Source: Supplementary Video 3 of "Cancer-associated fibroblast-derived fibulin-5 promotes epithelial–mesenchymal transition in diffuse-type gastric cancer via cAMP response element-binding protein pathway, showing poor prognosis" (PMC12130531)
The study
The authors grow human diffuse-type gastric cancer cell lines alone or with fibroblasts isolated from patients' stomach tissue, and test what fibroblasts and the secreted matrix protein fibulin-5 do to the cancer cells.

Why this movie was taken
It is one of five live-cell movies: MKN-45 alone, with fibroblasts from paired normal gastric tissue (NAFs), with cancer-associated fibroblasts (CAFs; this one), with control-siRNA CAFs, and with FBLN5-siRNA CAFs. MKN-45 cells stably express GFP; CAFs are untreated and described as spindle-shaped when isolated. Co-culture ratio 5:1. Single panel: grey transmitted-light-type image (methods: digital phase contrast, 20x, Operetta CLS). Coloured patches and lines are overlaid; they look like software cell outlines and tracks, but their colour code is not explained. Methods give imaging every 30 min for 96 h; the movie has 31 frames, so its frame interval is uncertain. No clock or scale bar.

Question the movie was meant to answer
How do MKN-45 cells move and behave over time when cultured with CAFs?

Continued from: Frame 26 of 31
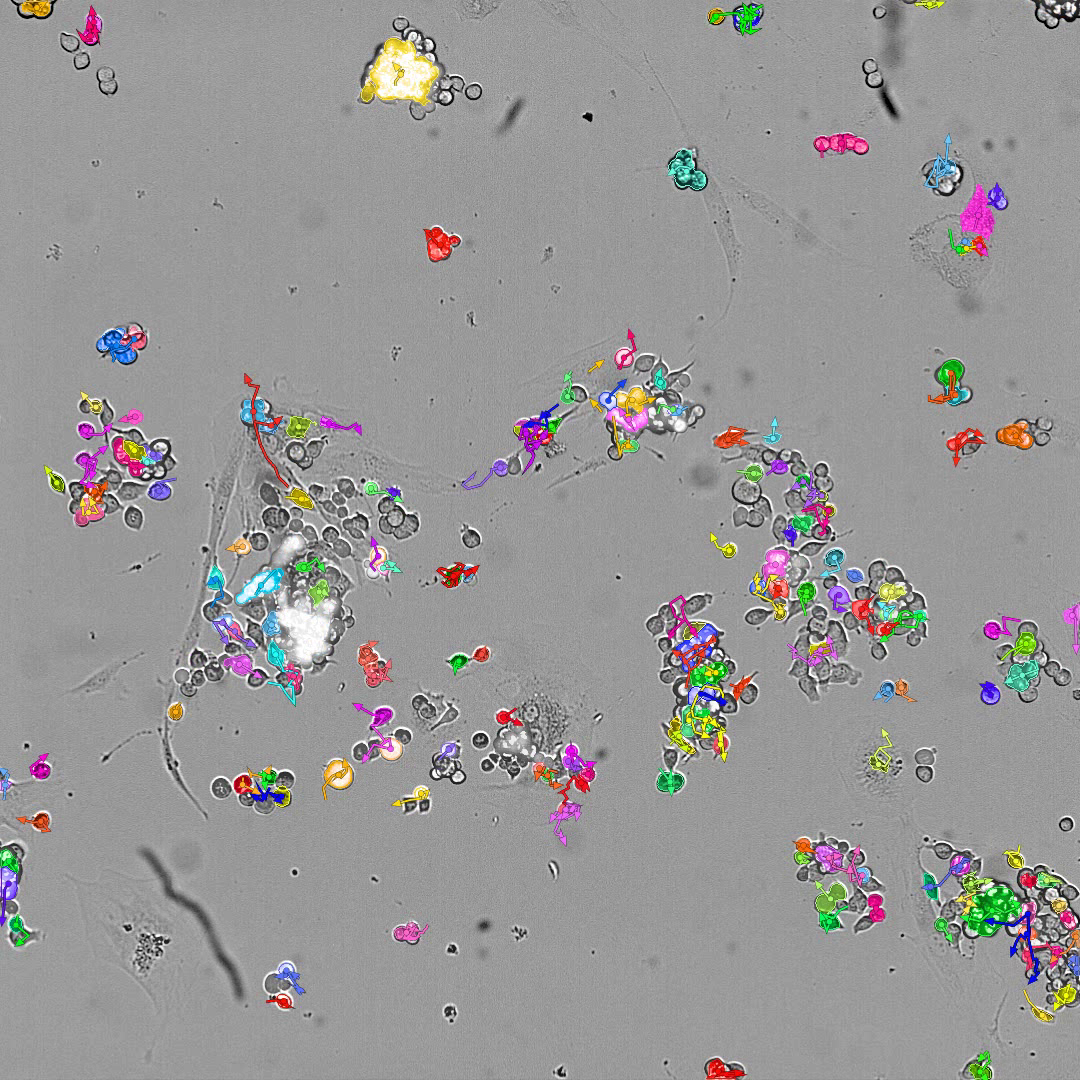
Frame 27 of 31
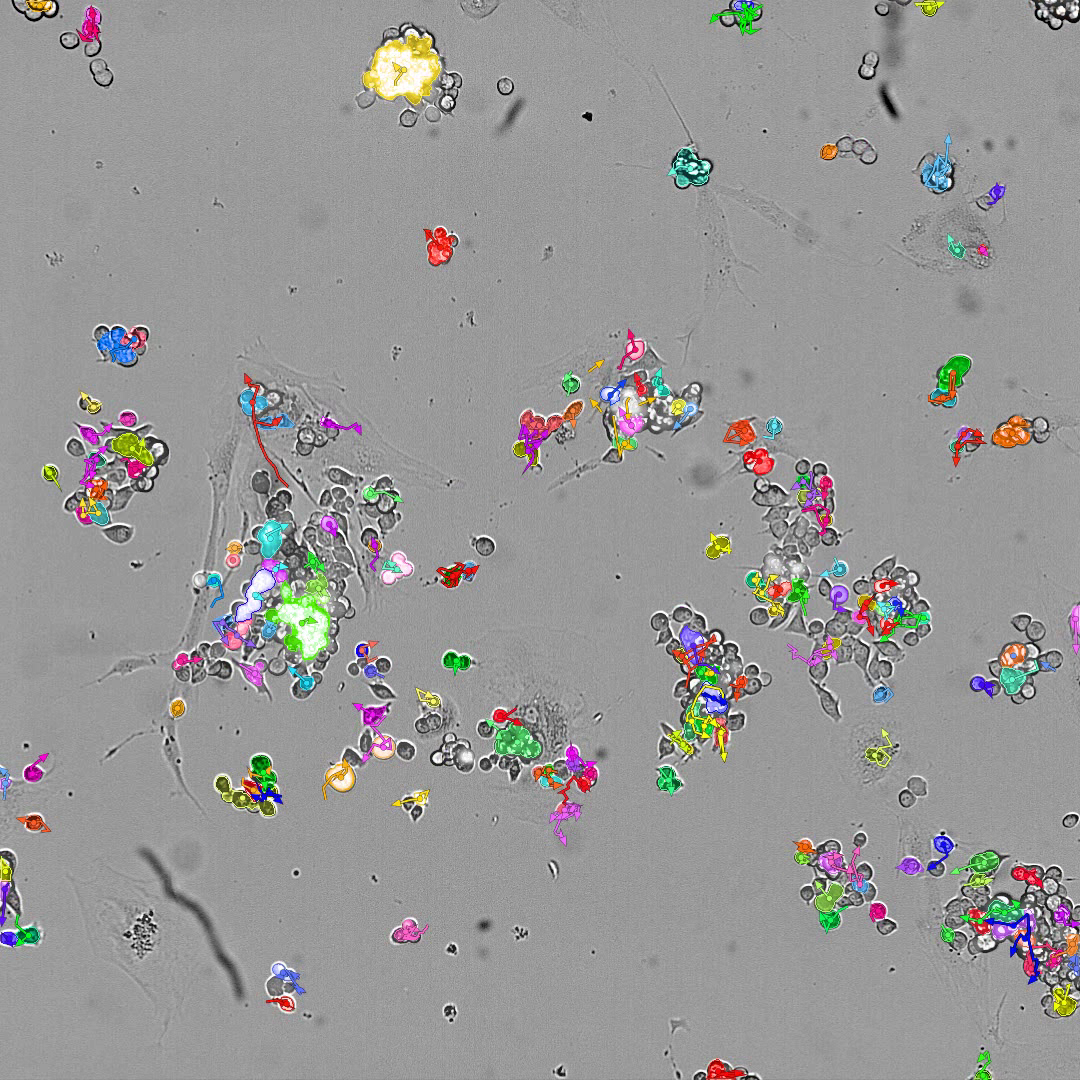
The CAF overlying the big left cluster breaks off its link with the central group. Its long arm had nearly bridged the gap, and now the cell is a broad sheet with a short, tapered tip. This is probably adhesion release followed by contraction. Two MKN-45 cells at the meeting point are no longer there, and the nearby group is a tighter chain, so they may have been drawn back with the opposing process.

Beneath that CAF, MKN-45 cells do the reverse: several round or oval cells become pointed and line up beside fine CAF processes running down the cluster's flank, again fitting guidance by adhesion. Yet a trio with no visible CAF loosens too, and a spindle cell appears there.

The small spindle CAF left of the cluster now shows a granular body and touches the flanking CAF, and the tapered process below also carries a body, so several small CAFs share this flank. The strand-linked pair sits together as two round cells, compatible with recent daughters. Both large pale cells persist undivided.

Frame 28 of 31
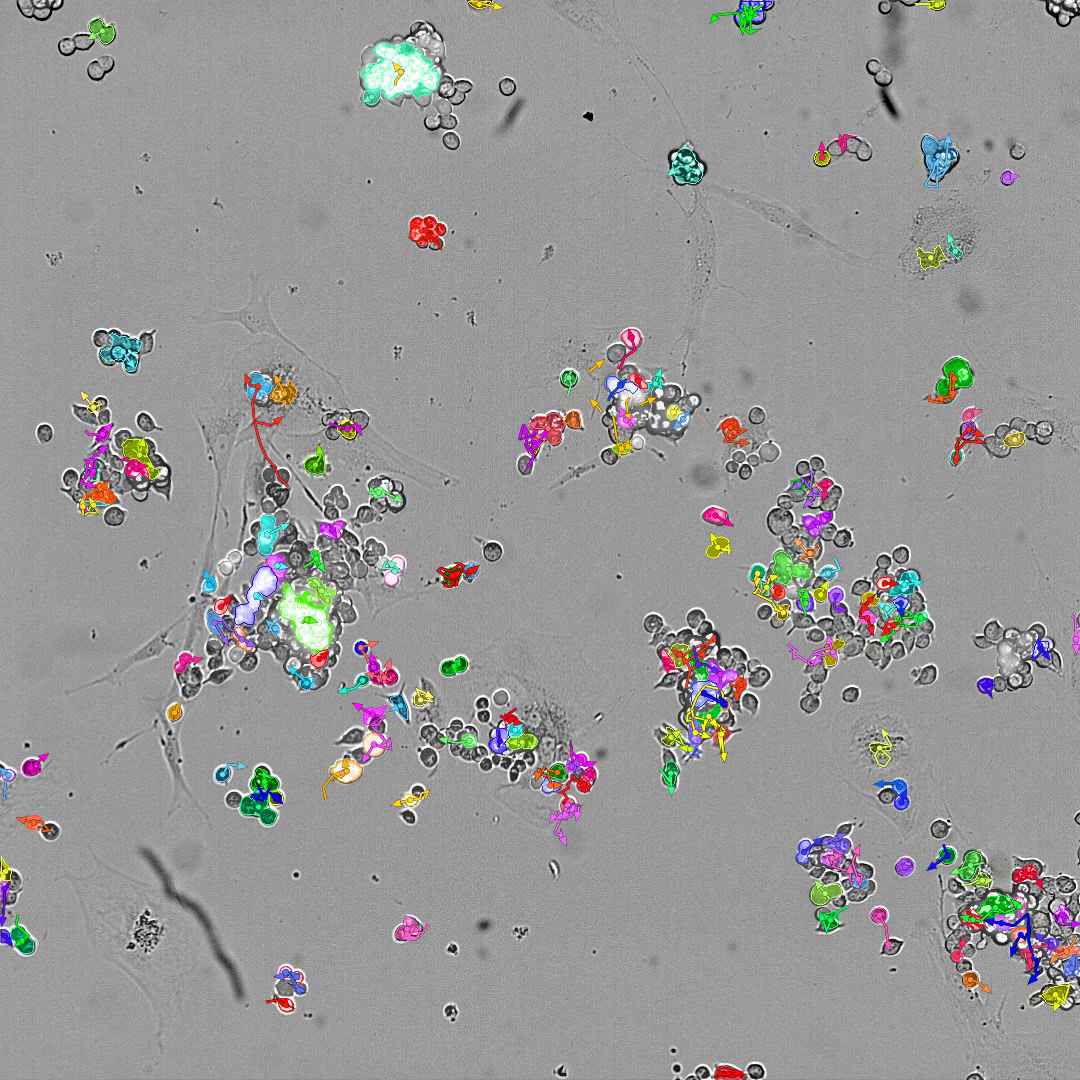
The right-central MKN-45 cells lose their grip together. The angular and spindle-shaped cells of frame 27 become mostly round, and the loose sheet between the two compact cores contracts into bead-like chains. So many cells rounding within one frame fits shared loss of adhesion or tension better than synchronised mitosis. The granular CAF below stays spread, so its retraction is not the obvious trigger, though fine processes above the group are no longer visible. A large, smooth, pale round cell appears nearby, possibly swelling; the two earlier pale cells persist undivided.

CAFs meanwhile keep building contacts. The upper one narrows into a straight spindle reaching almost to the central group. Above the big left cluster, a many-armed CAF emerges beside the granular body, probably migrating out from an overlap, although an unseen division is possible. What I called one broad sheet in frame 27 may therefore have been two CAFs.

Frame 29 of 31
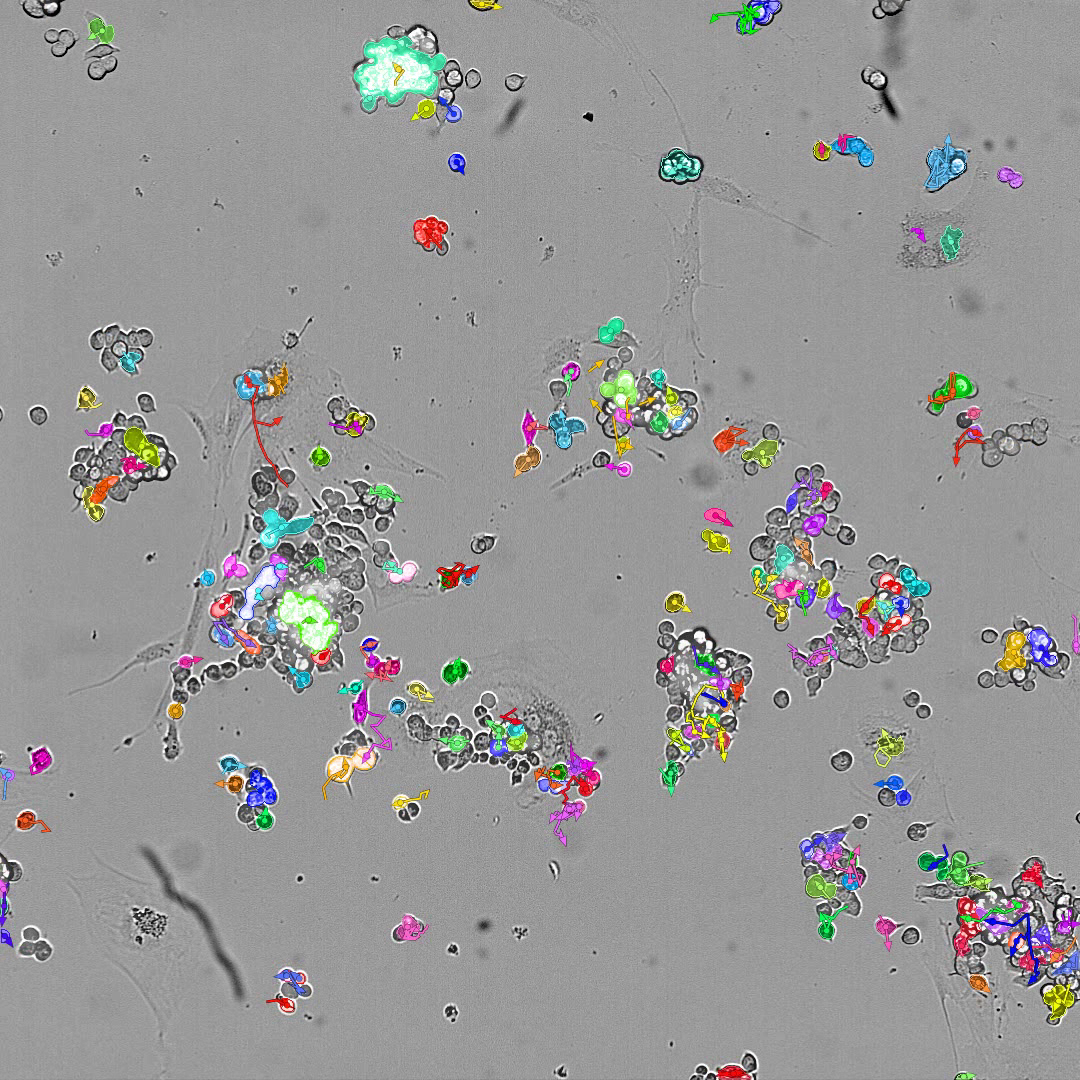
The CAFs are redistributing their contacts again. Above the big left cluster, the many-armed CAF disappears, and a small compact body with a short tail now lies nearby. It has probably pulled in its arms, either by contraction or for mitosis, since earlier compaction like this preceded two CAFs. Down the cluster's flank, the long branched process shortens to a dark, beaded stub, through retraction or because the small CAF along it has compacted. The upper CAF does the reverse: its spindle tip splays into fine prongs that reach the central group.

MKN-45 cells above the left cluster go from mostly round to a fan of oval and elongated cells, while those by the shortened process string into a rounded chain. Beside the central group, a compact chain loosens into angular cells. The right-central cells stay mostly round, so grip still changes locally.

A lone cell touching no visible CAF becomes two, probably by division. The two older large pale cells now touch but remain undivided.

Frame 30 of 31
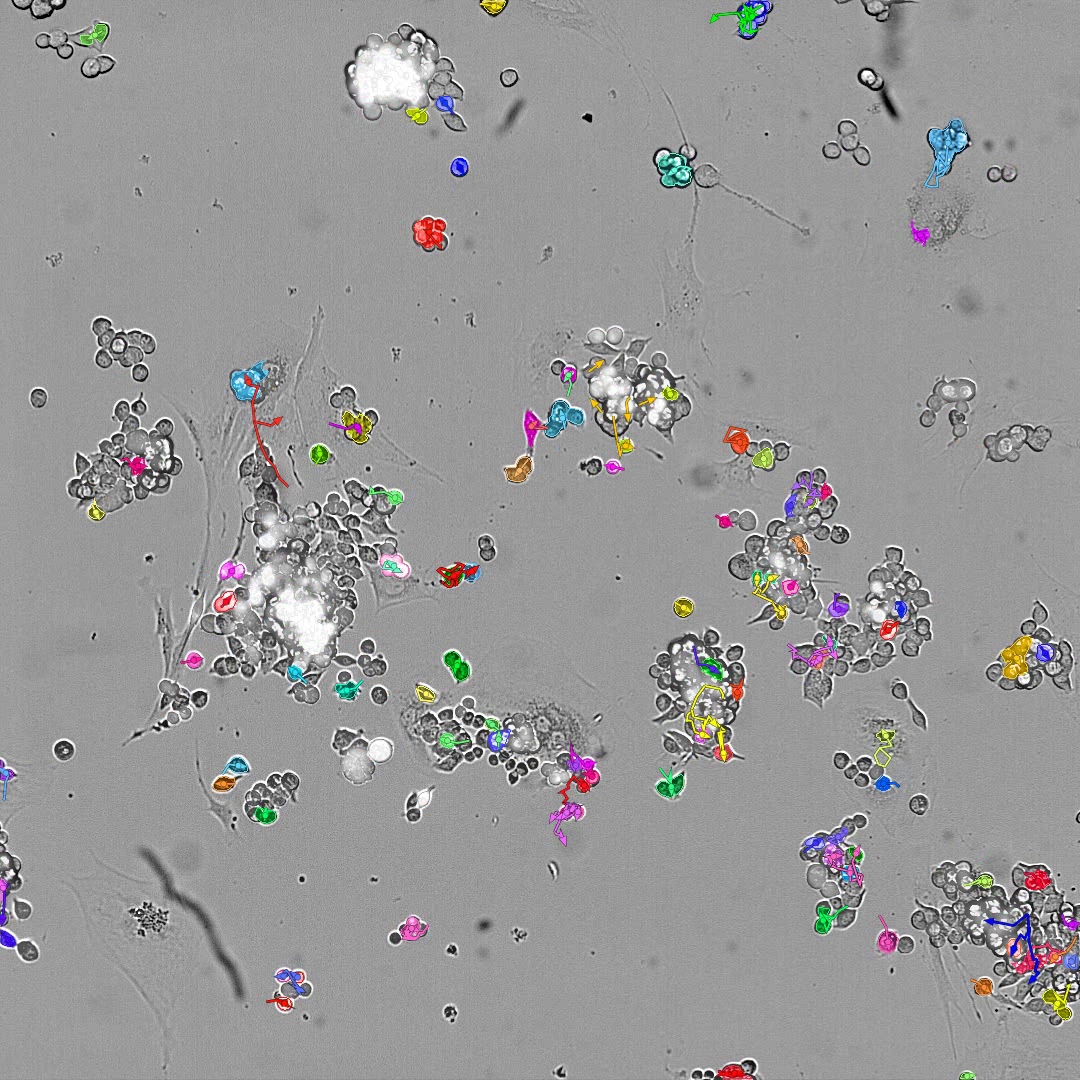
The CAF above the big left cluster reopens from its compact body into one long spindle. No second cell is obvious, so it had probably contracted rather than entered mitosis, though a daughter could lie hidden among the overlapping CAFs. Near the top, another CAF does the reverse: its spread body becomes a round cell trailing a long beaded strand. This could be mitotic rounding, like the compactions that preceded two CAFs earlier, or adhesion release.

The CAFs flanking the cluster also rearrange. One turns from lying sideways to an upright spindle, a thin process now ends in a branched foot below, and the rounded MKN-45 chain gathers into a small group. Right of the cluster, cancer cells pack beside a broadly spread CAF.

MKN-45 cells become pointed around the central group, but also at the far right without an obvious CAF, so contact still cannot explain all spreading. One large pale cell looks mottled, with a scalloped edge, which could mean degeneration; its surface was masked by the overlay in the preceding frames, so the mottling may be older. Its neighbour remains smooth, and neither has divided.

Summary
The dish holds two motile systems: CAFs that continually pull, extend, retract and divide, and weakly cohesive MKN-45 cells that grip, round up and multiply. At frame 1, spread CAFs and small round MKN-45 groups are sparse. By frames 5–9, CAFs migrate into clusters and some cancer cells stretch along them, then round and probably divide. Between frames 9 and 10, and again between 19 and 20, a compacted CAF gives way to two cells, probably divisions; a third is possible near frame 22. From frames 16–30, MKN-45 cells repeatedly spread and round locally, while clusters enlarge and develop bright, probably multilayered cores. Similar bright-cored clusters form in the MKN-45-alone movie, so cores do not need CAFs.

The clock is uncertain. One isolated cell becomes a colony of roughly ten by frame 30. With 30-minute frames that would be a doubling every 4 to 5 hours, which is implausible; spreading 96 h over the movie gives about 3 h per frame and 28 h per doubling. Changes I called rapid "within one frame" may therefore have taken hours, and many mitoses were missed.

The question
Partly. MKN-45 cells in this culture mostly stay local, multiply and rearrange; they do not disperse widely. Near CAFs, some align and elongate (frames 5, 14, 22, 26), but reversibly (frames 18, 23, 28), and dividing remains possible (frames 9, 16). CAFs often bring contact by moving to the cancer cells (frames 5, 12).

In the MKN-45-alone movie, cells at cluster edges also flatten and become pointed, so this shape change does not require CAFs or their secretions. What differs is growth and scatter. Cell-covered area rises about 2.1-fold alone, 3.0-fold with NAFs, 3.7-fold here, 3.4-fold with control-siRNA CAFs and 2.6-fold with FBLN5-siRNA CAFs. The number of separate cell groups stays near 30 alone and near 45 with FBLN5-siRNA CAFs, but rises from 53 to 65 here, 38 to 65 with NAFs and 37 to 69 with control-siRNA CAFs. These counts fit fibroblasts, and perhaps fibulin-5, favouring growth and separation. They come from one field each, with unequal starting numbers, some fibroblast area included and piled-up clusters undercounted, so they do not prove it. The movie cannot separate contact, matrix and soluble factors, and the overlaid tracks also include some CAFs.

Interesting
1. CAFs behave differently from one another. The flat, granular lower-left CAF stays nearly in place from frame 14 to 30, while thin CAFs travel and probably divide. It could be senescent-like or simply strongly adherent. The contrast is clear; the cause is a guess. EdU, p16 and senescence-associated β-galactosidase staining, with single-cell tracking, would test it.

2. MKN-45 growth is uneven away from CAFs. The isolated upper-left cell founds a colony of about ten, while a small group near the bottom goes only from two or three cells to three or four. A lone dark, granular body below it never moves or divides and shrinks slightly; it is more likely dead than quiescent. Some small groups in the MKN-45-alone movie also barely grow, so uneven growth need not reflect distance from CAFs. Quiescence, damage or clonal differences are possible. Lineage tracking with a cell-cycle reporter would test it.

3. Two large, pale cells stand out from frame 18, never visibly divide after that, and touch by frame 29; one is mottled at frame 30. At least one is probably much older: a large pale cell sits on the thin lower CAF from frame 1. In the control-siRNA CAF movie a similar large pale cell or pair becomes a group of several, suggesting that such cells can live and multiply. In other work, polyploid giant cancer cells are viable and can divide (PMC3858113). I now favour long-lived, possibly polyploid cells, with one perhaps degenerating late. Membrane-integrity and caspase dyes plus DNA content would distinguish these.

